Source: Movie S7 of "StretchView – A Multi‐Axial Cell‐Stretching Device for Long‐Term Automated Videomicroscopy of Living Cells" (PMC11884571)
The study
The authors build a vacuum-driven silicone (PDMS) device that stretches a thin, collagen-coated membrane carrying living cells, image the cells in both relaxed and stretched states, and measure cell movement, shape and E-cadherin localization.

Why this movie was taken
It is part of the single-cell shape analysis. A confluent monolayer of MDCK (dog kidney epithelial) cells is under 5% radial (equal in all directions) cyclic stretch, period 20 s (10 s stretched, 10 s relaxed). Single panel, phase contrast, 20x air objective, no fluorescence. Images were registered to a cell-cell intersection near the centre and then cropped. Coloured outlines are cell borders found automatically by Cellpose in TrackMate; coloured lines inside cells are their tracks. Neither colour set is stated to report a measured quantity. The stated interval between displayed frames is 30 s. The clock runs from 00:00 to 07:12, its unit not printed; the frame count fits hours:minutes. Scale bar 50 µm.

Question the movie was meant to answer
Do the positions, areas and shapes of individual cells in the monolayer change during cyclic radial stretch, and if so, how?

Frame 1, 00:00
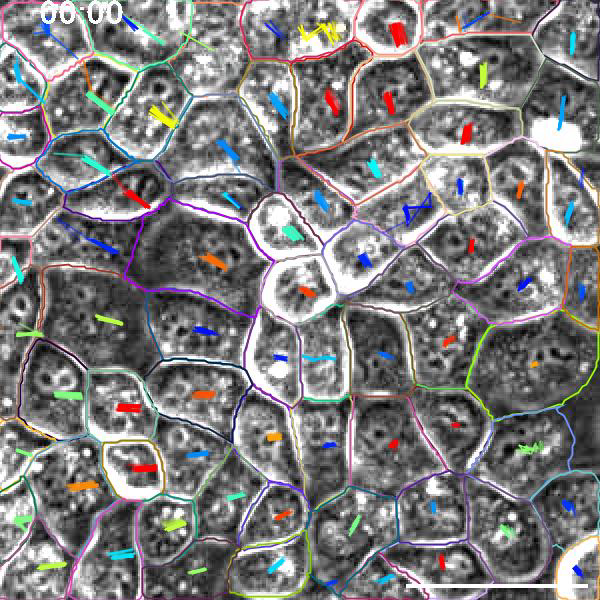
This is a confluent MDCK sheet, a kidney epithelium whose cells are held together by E-cadherin junctions coupled to contractile actomyosin and anchored to the collagen-coated membrane through integrins. Each cell's outline reflects a balance between cortical tension, neighbour adhesion and substrate grip. Equal stretch in all directions should enlarge cells without favouring an axis. The experiment asks whether they spring back elastically with each 20 s cycle, and whether hours of cycling bring lasting change through junction remodelling, neighbour exchange or crawling.

At the start the cells tile the field as polygons meeting mostly at three-way junctions, with no obvious gap. The sheet is uneven: broad, dark, probably flat cells, some over 30 µm across, adjoin compact cells with bright phase halos, including a cluster near the centre. Those are probably taller or more rounded; incipient division or extrusion is possible but not shown.

The track segments, which seem to include later positions, are mostly short and point toward a region roughly 55 µm to the lower right of the centre. They lengthen away from it by about 4-6% of the distance, as a 5% dilation about a fixed point would produce and migration would not. One frame cannot tell whether the sheet is relaxed or stretched; with 30 s sampling, successive frames should alternate between the two.

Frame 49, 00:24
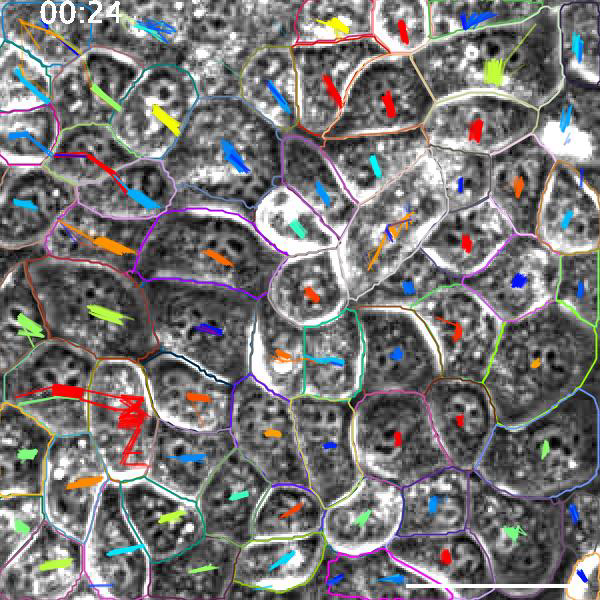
Over about 72 stretch cycles the sheet has stayed confluent and most cells have held their place, yet individual cells have reshaped. Both frames should fall in the same nominal phase of the cycle, and neighbours change in opposite directions, so this is probably junction remodelling, not elastic strain. Below the central cluster, a dark cell gradually widens from roughly 16 to 21 µm and its border bows into the neighbour on its right, as expected if that shared junction carries unequal tension or pressure. Farther down, a polygonal cell rounds and gains a bright halo within about 8 minutes, then stays rounded. Cortical contraction is likely; mitotic rounding is possible, but no chromosomes or division are visible.

Two compact pairs, one beside the central cluster and one at lower left, lose the bright halos between partners. They may be flattening, perhaps as recent sisters. The pair beside the cluster flips between one and two outlines, so merging here reflects segmentation of a faint border, not evidence of fusion.

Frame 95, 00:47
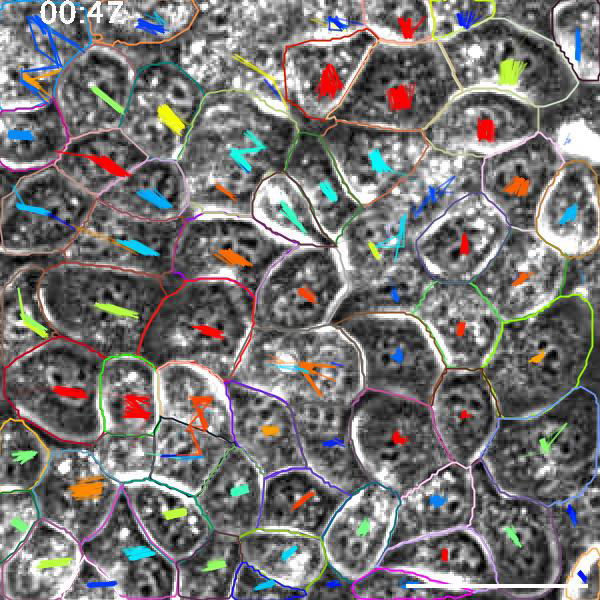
The monolayer keeps remodelling without losing confluence, and its brightest cells are relaxing. The central cell gradually widens from about 22 to 26 µm, its halo fades and its round outline becomes more angular; the halo between the dark cell to its left and the pair below it also fades. Together these suggest cells spreading flatter, probably as cortical tension falls and adhesion takes over, though phase contrast does not measure height. The change builds across both sampled phases of the cycle, so it is not elastic stretch.

The broad cell left of the centre narrows mainly in the second half as its left border shifts roughly 10 µm inward, while the dark cell beneath it arches upward. Neighbours are therefore trading area, probably through junctional tension and local crawling.

The lower rounded cell loses its halo within minutes and elongates from about 20 to 27 µm without visibly dividing. Its rounding was therefore temporary, which favours transient contraction over mitosis.

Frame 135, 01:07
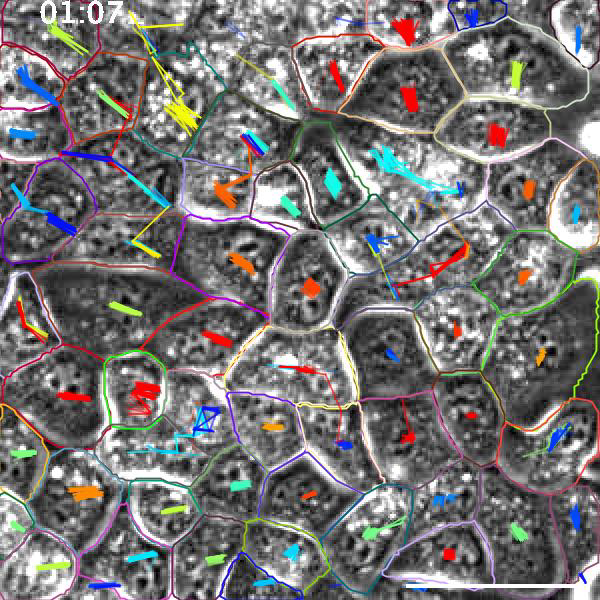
The sheet stays confluent while neighbouring cells push area back and forth, and some earlier changes now reverse. The central cell narrows from about 25 to 22 µm and lengthens across that axis, as its left neighbour broadens toward it and the dark cell below that neighbour loses its arched top. The broad cell at far left extends a tip roughly 13 µm into the space given up. Five percent strain on a 25 µm cell is only about 1.3 µm, so fluctuating junctional tension and local crawling are more likely causes. The central cell's earlier widening was therefore not lasting spreading.

The haloed cell right of centre loses its ring within about 10 minutes and becomes angular, and the upper cell of the lower-left pair loses its halo abruptly near 01:00. Both probably flatten as cortical tension falls and adhesion dominates; no division is visible. Long track jumps here reflect outlines merging across faint borders, not migration.

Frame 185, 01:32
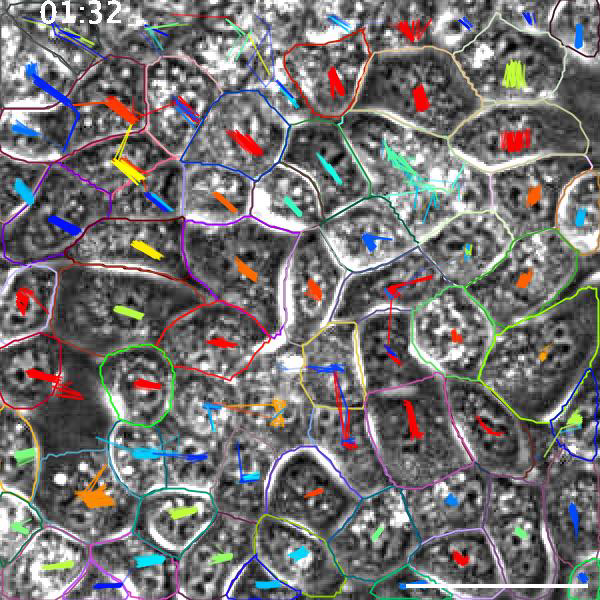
The sheet remains confluent while a few cells gain area at their neighbours' expense. The central cell narrows stepwise from about 20 to 16 µm, its left border bowing in under a brighter halo as the left neighbour pushes toward it. This is far more than 5% strain predicts and builds across both sampled phases, so junctional tension and local crawling remain likelier than elastic recoil. The dark cell to its lower right also narrows, from about 21 to 15 µm, as the granular cell beside it rounds.

At lower left, the granular body of one cell withdraws leftward from about 01:15, leaving a smooth, dark zone of some 350 µm² beside the haloed cell, which widens slightly. This is probably a thin lamella, though a small gap cannot be excluded.

The far-left cell's advancing tip pulls back roughly 7 µm, so that gain was transient. Right of centre, one outline becomes two across a faint border, which is better explained by segmentation than division.

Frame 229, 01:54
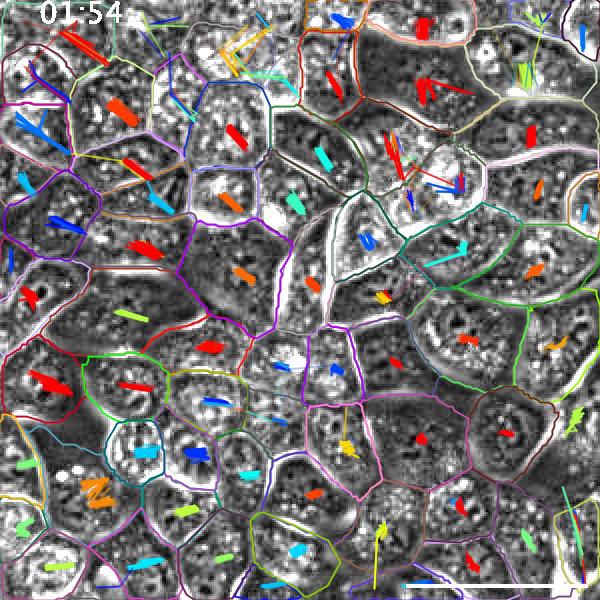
The sheet now seems to be rearranging neighbour contacts as well as trading area. The cell to the upper right of the central cell rounds under a bright halo around 01:43, then tapers into a wedge, its width falling to about 20 µm. As it pulls in, the central cell extends a tip roughly 9 µm up its left side, and the border it shared with the dark cell above shrinks from about 15 µm to nearly a point. That is the geometry of a neighbour exchange approaching a four-way meeting, probably driven by actomyosin contraction of the shrinking junction; a completed exchange is not visible.

The granular cell below it reverses its rounding, spreading from about 25 to 33 µm as its right neighbour gives way, so that contraction was transient. At lower left, the smooth dark zone holds near 340 µm² until about 01:49. Then the withdrawn granular cell re-advances, the once-rounded cell extends toward it, and nearly half the zone is covered by 01:54. That fast, partial recovery argues against a growing hole, though the remainder could still be lamella or gap.

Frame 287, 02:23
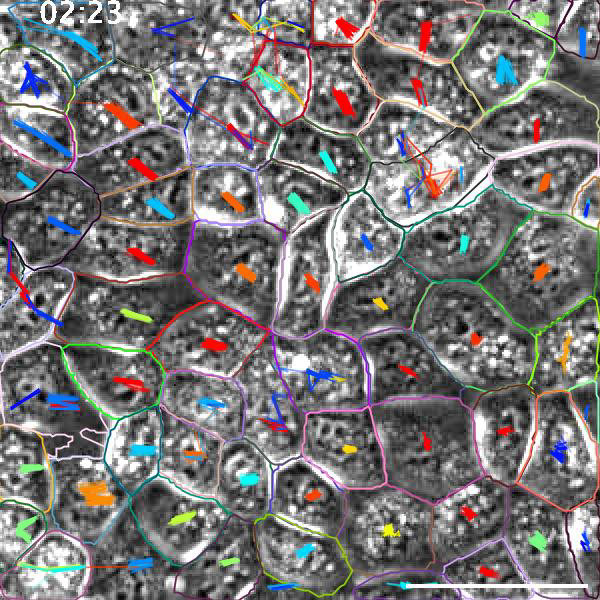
The monolayer stays confluent as cells continue trading area, clearest on its lower-right side. There a dark cell narrows from about 25 to 17 µm, first quickly by 01:59, then after a pause again at the end. Its right border moves inward as the granular neighbour fills the smooth zone beside it, while halos brighten along its sides. That is probably lateral crowding with active contraction and crawling, since 5% strain cannot explain it.

Above, a broad cell withdraws its left tip roughly 12 µm and deepens downward. The cells above and below that tip, which met nearly at a point, now share a border of about 13 µm. A junction has therefore lengthened from a near-four-way vertex, though a completed neighbour exchange is not established. Beside the central cell, the earlier near-four-way meeting shows no resolution and appears stalled.

At lower left, the smooth dark zone keeps shrinking, from about 190 to 110 µm² by 02:12, and then stays open as the adjacent cell extends about 6 µm leftward above it. Recovery has slowed rather than finished.

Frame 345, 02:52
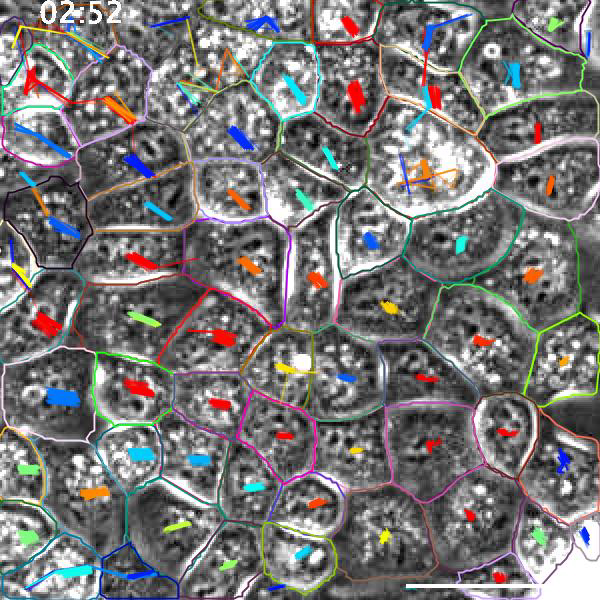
The sheet stays confluent as contracting cells give up ground that their neighbours take. At lower left, a triangular cell between the smooth dark zone and the compact haloed cell below it keeps its pointed left tip until about 02:32, then withdraws it roughly 9 µm by 02:38 and stays blunt. The cell to its left extends its outline into that space and around the dark zone, favouring a lamella over a gap. Such a fast, lasting retraction suggests tip adhesions released under actomyosin tension, though neither is labelled.

At lower right, the narrowed dark cell stays about 17 µm wide but rounds by 02:42 inside a nearly complete halo, as cortical contraction would produce. Mitotic rounding remains possible, but no division is visible. Its right neighbour loses much of its halo, suggesting it relaxes and flattens.

The bottom-left rounded cell also loses its ring and lengthens along the substrate. The central cell remains narrow, with no visible neighbour exchange.

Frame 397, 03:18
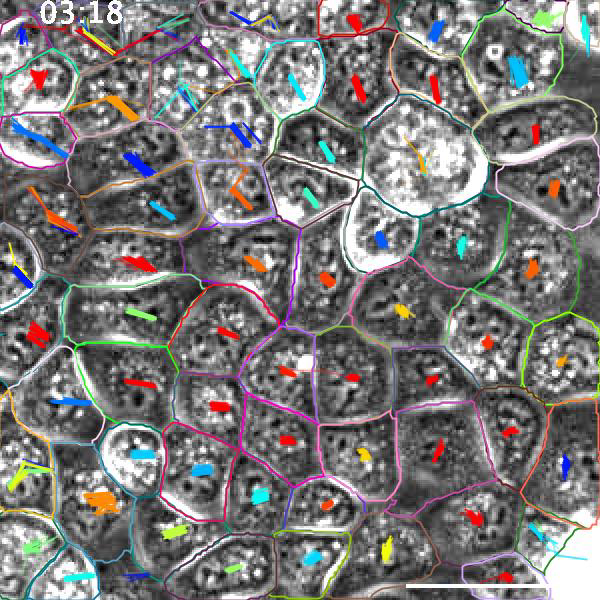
The sheet stays confluent while contraction passes from some cells to others. At lower left, the cell above the compact haloed cell pushes its upper left border about 7 µm into its neighbour by 03:00-03:05, then holds; the neighbour's right side narrows to a wedge. That one-sided, lasting gain fits crawling or unequal junctional tension, not radial strain. The compact cell below keeps its place but rounds inside a bright, nearly complete halo from about 03:10, probably as its cortex tightens.

The central cell loses the halos along its sides and widens late, from about 17 to 20 µm, while its right neighbour rounds up. Its long narrowing was therefore at least partly reversible. The large granular cell above that neighbour also rounds by 03:10; contraction is likely, mitosis possible but unproven.

At lower right, the rounded cell loses its halo by about 03:10 and becomes angular without visibly dividing, which favours transient contraction over mitosis there.

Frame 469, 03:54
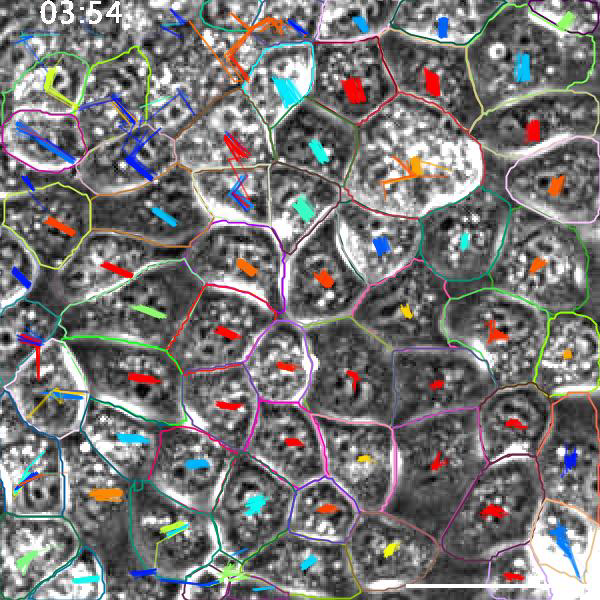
The sheet stays confluent as rounded cells re-spread and other cells contract. At lower left, the compact haloed cell keeps its ring until about 03:24, loses it by 03:36 and holds a wedge shape. It extends roughly 6 µm up and left beneath the cell above it, as the left neighbour's lower right corner withdraws. Cortical relaxation with renewed crawling is the likely cause; no division is visible.

The central cell widens from about 20 to 24 µm by 03:39 and then holds its width while shortening, so its area rises by about a third and falls back. Its right neighbour loses most of its halo late and tapers downward. The large granular cell above becomes less round, its left side drawn into a point, without visibly dividing; this favours transient contraction over mitosis. Below the central cell, another cell narrows and rounds under a halo by 03:48.

At lower right, one cell elongates upward as the cell above it shortens by roughly 9 µm. These uneven trades between neighbours far exceed 5% strain, so active remodelling remains likelier than elastic deformation.

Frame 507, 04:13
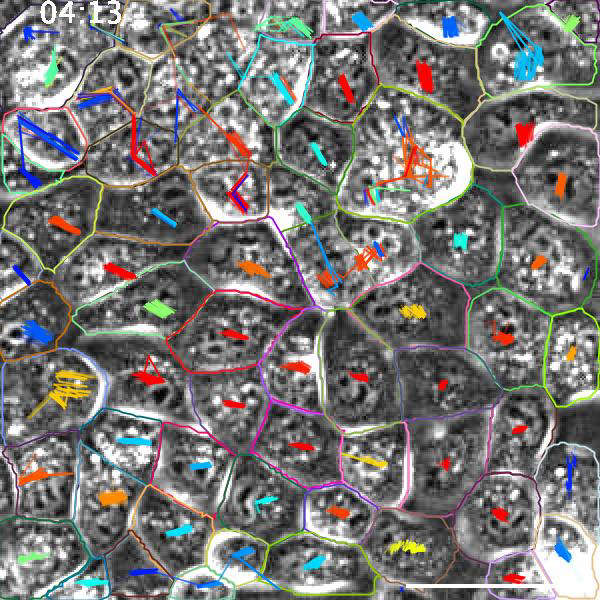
The sheet stays confluent as rounded cells re-spread and several recent area trades reverse. The cell below the central cell loses most of its halo and becomes a polygon by about 04:04, without visibly dividing, so its rounding was probably transient cortical contraction. Meanwhile, the central cell's left neighbour gradually extends its lower right corner about 10 µm, and the central cell's broad base tapers toward a crowded vertex. Its widening therefore did not last; one-sided crawling or junctional tension is likely, and no neighbour exchange is established.

At far left, a haloed cell rounds and bulges roughly 6-9 µm into its right neighbour, building through the interval. At lower right, the cell that had elongated upward shortens and rounds as the cell above reclaims about 5 µm. These opposing trades exceed 5% strain and favour active remodelling.

Changing outlines in the large granular cell and merging outlines around the central cell reflect segmentation, not demonstrated division or fusion.

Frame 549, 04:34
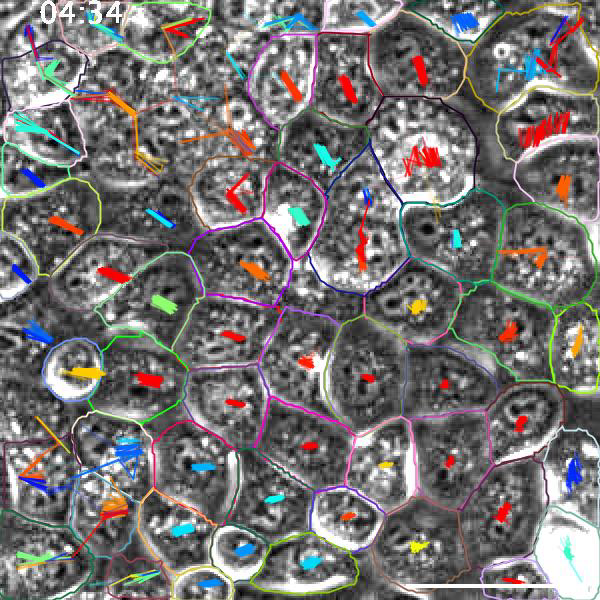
The central cell collapses, and a second cell rounds up almost at the same moment. Within about two minutes of 04:13 the tapering central cell becomes a brilliantly refractile body about 17 µm across. By 04:19 it has lost its rounded outline, leaving bright granules at the crowded vertex while its right neighbour spreads into the space. Such speed suggests violent cortical contraction, possibly the start of apoptosis or extrusion; in MDCK sheets, neighbours send lamellipodia under a dying cell and seal its site [PMC7810754]. No body is seen leaving, and a low, dark area reopens at the site by about 04:33, so partial re-spreading of the same cell is also possible.

The haloed far-left cell keeps its broad outline until 04:15, then draws in to a nearly round, irregular body about 15 µm across by 04:18-04:20 and holds it, while granular neighbouring cytoplasm fills in. Mitotic rounding, extrusion and death all remain possible, and no division is visible. The shared timing could mean a common mechanical jolt, or chance.

To the right of the large granular cell, a neighbour withdraws its left tip about 11 µm from 04:24 onward, leaving a smooth, dark zone; lamella or small gap cannot be told apart.

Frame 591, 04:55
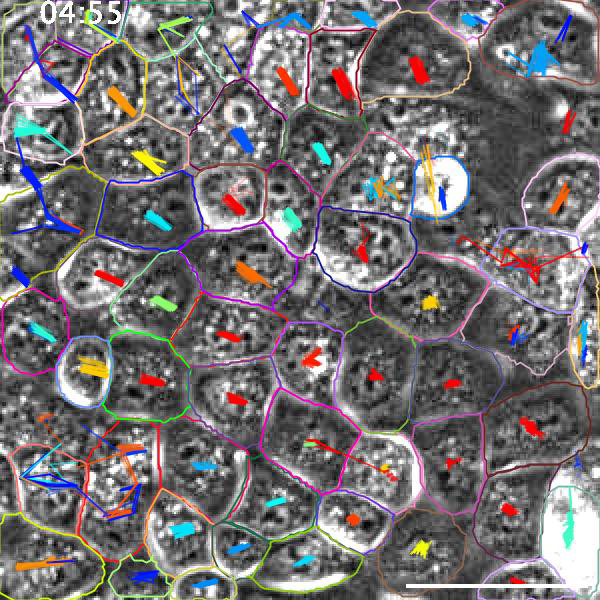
The large granular cell above and right of the central cell is now collapsing part of its body into a compact, very refractile mass. The bright rim along its lower edge thickens by 04:41, separates as a discrete body at 04:44, and holds at roughly 16-18 µm across through 04:55. Strong contraction is likely; early extrusion or death is a better candidate than before. Mitosis, a large bleb or a second cell rounding there remain possible, and no division or detachment is visible. The cell beneath is squeezed to about half its height.

To the right, the smooth dark zone widens from about 6-11 µm to as much as 25 µm, as the granular cell and its right neighbours draw back. A spreading lamella could cover it, as MDCK neighbours do during extrusion, but a real gap is now harder to exclude, so continued confluence is uncertain here.

The far-left rounded cell becomes slightly oval without dividing, leaving its fate open.

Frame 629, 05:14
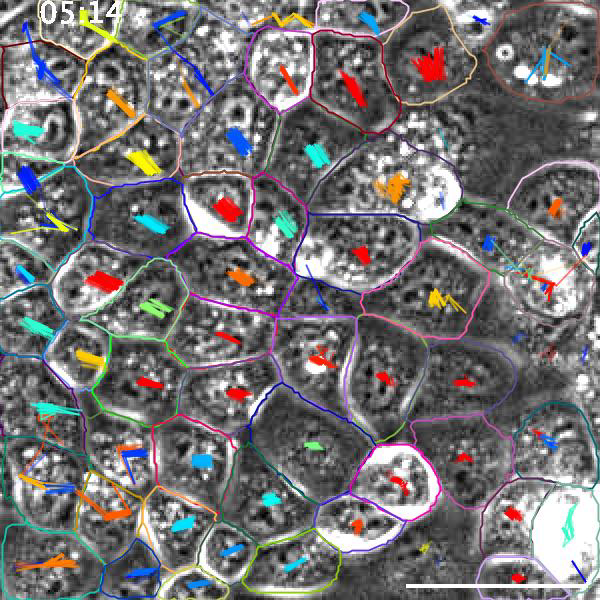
The compact, bright mass at the large granular cell dims and loses its circular outline, which argues against completed extrusion or apoptotic fragmentation. It shrinks slightly by 05:04, and from about 05:06 it is a bright crescent facing the smooth zone. Either a contracted lobe or bleb is relaxing, or a separate small rounded cell is flattening; a merged outline across a faint border cannot decide between them.

The far-left cell stays rounded through 05:08, then becomes a four-sided polygon and thins its halo without visibly dividing. That favours prolonged cortical contraction over mitosis, extrusion or death.

Contraction builds elsewhere: at lower right of centre, one cell's halo spreads around most of its edge by 05:04-05:07 and it rounds to about 25 by 21 µm, so mitotic entry remains possible. The dark cell beside it grows by about a third in area, lengthening from about 28 to 35 µm, which suggests crawling or unequal junctional tension. Where the central cell collapsed, bright material gathers again at the vertex by about 05:12. The smooth dark zone peaks near 700 µm² at 05:03 without then enlarging further; lamella or gap remains unresolved.

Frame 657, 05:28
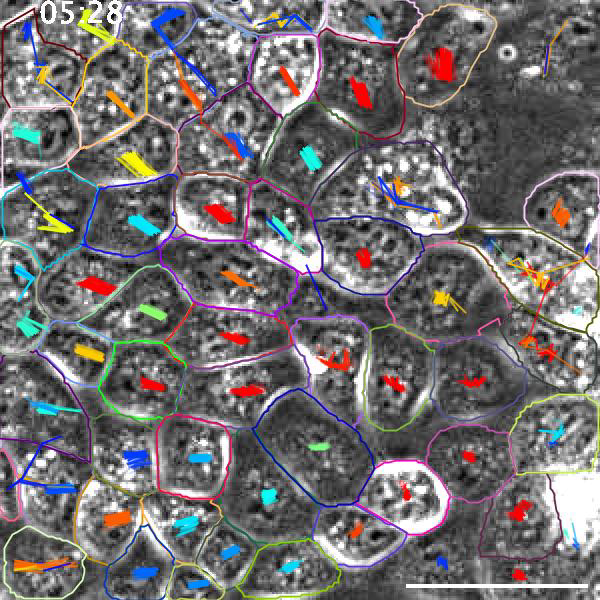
The sheet is mainly relaxing, as several contracted cells re-spread over the substrate. At the large granular cell, the bright crescent thins, and around 05:26 the region shows as a discrete round body about 15 µm across with its own complete rim. A separate small cell that is flattening therefore becomes likelier than a lobe of the granular cell, though phase contrast cannot prove a membrane between them.

At the vertex where the central cell collapsed, a round, refractile body stands out from about 05:16. It is around 11 µm across, with a dark core by 05:25, and is still there at 05:28. A bleb or contracted lobe of a neighbour is possible, as is a remnant of the collapsed cell; its changing outline does not settle the owner.

At left, a haloed cell loses its ring and broadens, probably as cortical tension falls and adhesion spreads it. At lower right, the very bright material at the edge recedes about 6 µm as its left neighbour widens.

The rounded cell right of centre keeps its halo without dividing, so mitotic entry remains possible, while the halo of its lower-left neighbour thins. The smooth dark zone grows by roughly a third, to about 800 µm². Lamella or gap is still unresolved.

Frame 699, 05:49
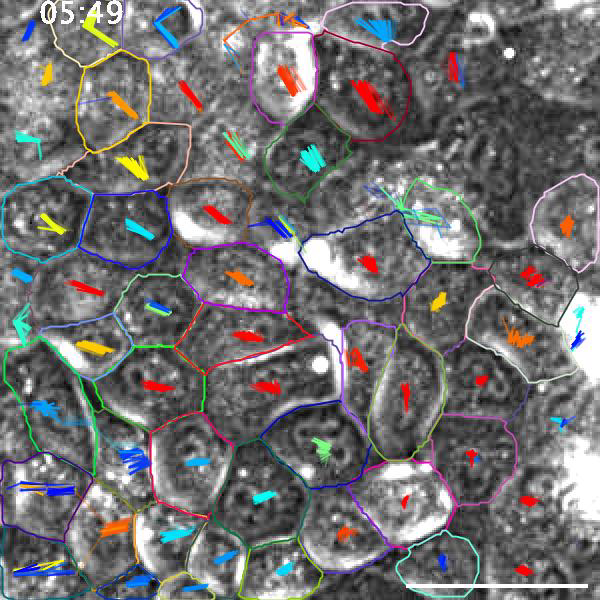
The sheet keeps trading area around one cell that stays firmly contracted. The rounded cell right of centre keeps its bright rim throughout, about 25 by 20 µm and slightly oval, with no sign of dividing. It looks blunter only at 05:49, when the whole field is out of focus, so this is not relaxation. It has now been rounded for about 45 minutes; prolonged cortical contraction or mitotic entry remains open.

Just above it, the oval cell lengthens from about 29 to 38 µm, mostly early, and its lower tip approaches the rounded cell, although a neighbour exchange is not established. Farther right, a granular cell's smooth leading zone fills with granular cytoplasm as its dark left neighbour narrows from about 34 to 24 µm. Crawling followed by movement of the cell body is likely. These one-sided gains exceed 5% strain.

The large smooth zone peaks near 920 µm² about 05:37 and then starts to shrink, as faintly granular, very flat cytoplasm spreads into it from the large granular cell's side. That favours a thin lamella, at least along this edge. At the vertex where the central cell collapsed, the refractile body persists to 05:46, so this is one lasting structure rather than repeated blebbing. Lost outlines at 05:49 do not show cell loss.

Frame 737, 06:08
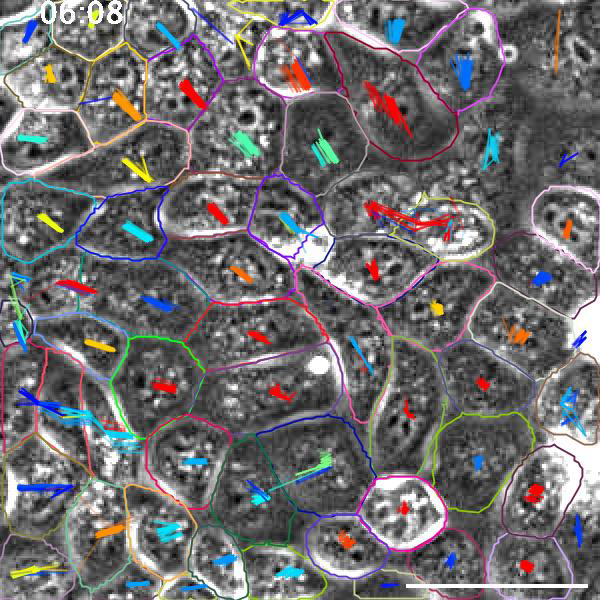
Spreading cells close in on the large smooth zone. Near the top, a haloed cell loses much of its rim after 05:58 and widens from about 18 to 25 µm, while its dark right neighbour narrows on that side and extends its far border roughly 13 µm into part of the zone. Beyond that border, a very flat, faintly granular cell body also advances into it, and the smooth area falls from about 800 to 630 µm². Cytoplasm following behind a smooth margin is what a crawling cell behind its lamella would show, although a gap ahead of the front is not excluded. 5% strain cannot explain changes this large.

The cell right of centre stays rounded under a nearly complete halo, about 24 by 20 µm at 06:08. It has now held this shape for about an hour without visibly dividing; prolonged cortical contraction is likely and mitotic entry remains possible.

At the vertex where the central cell collapsed, the refractile body persists at about 11 µm across. Its new separate outline does not establish a separate cell, so a neighbour's bleb or a remnant of the collapsed cell remains likely. With focus restored, cells reappear, confirming they were not lost.

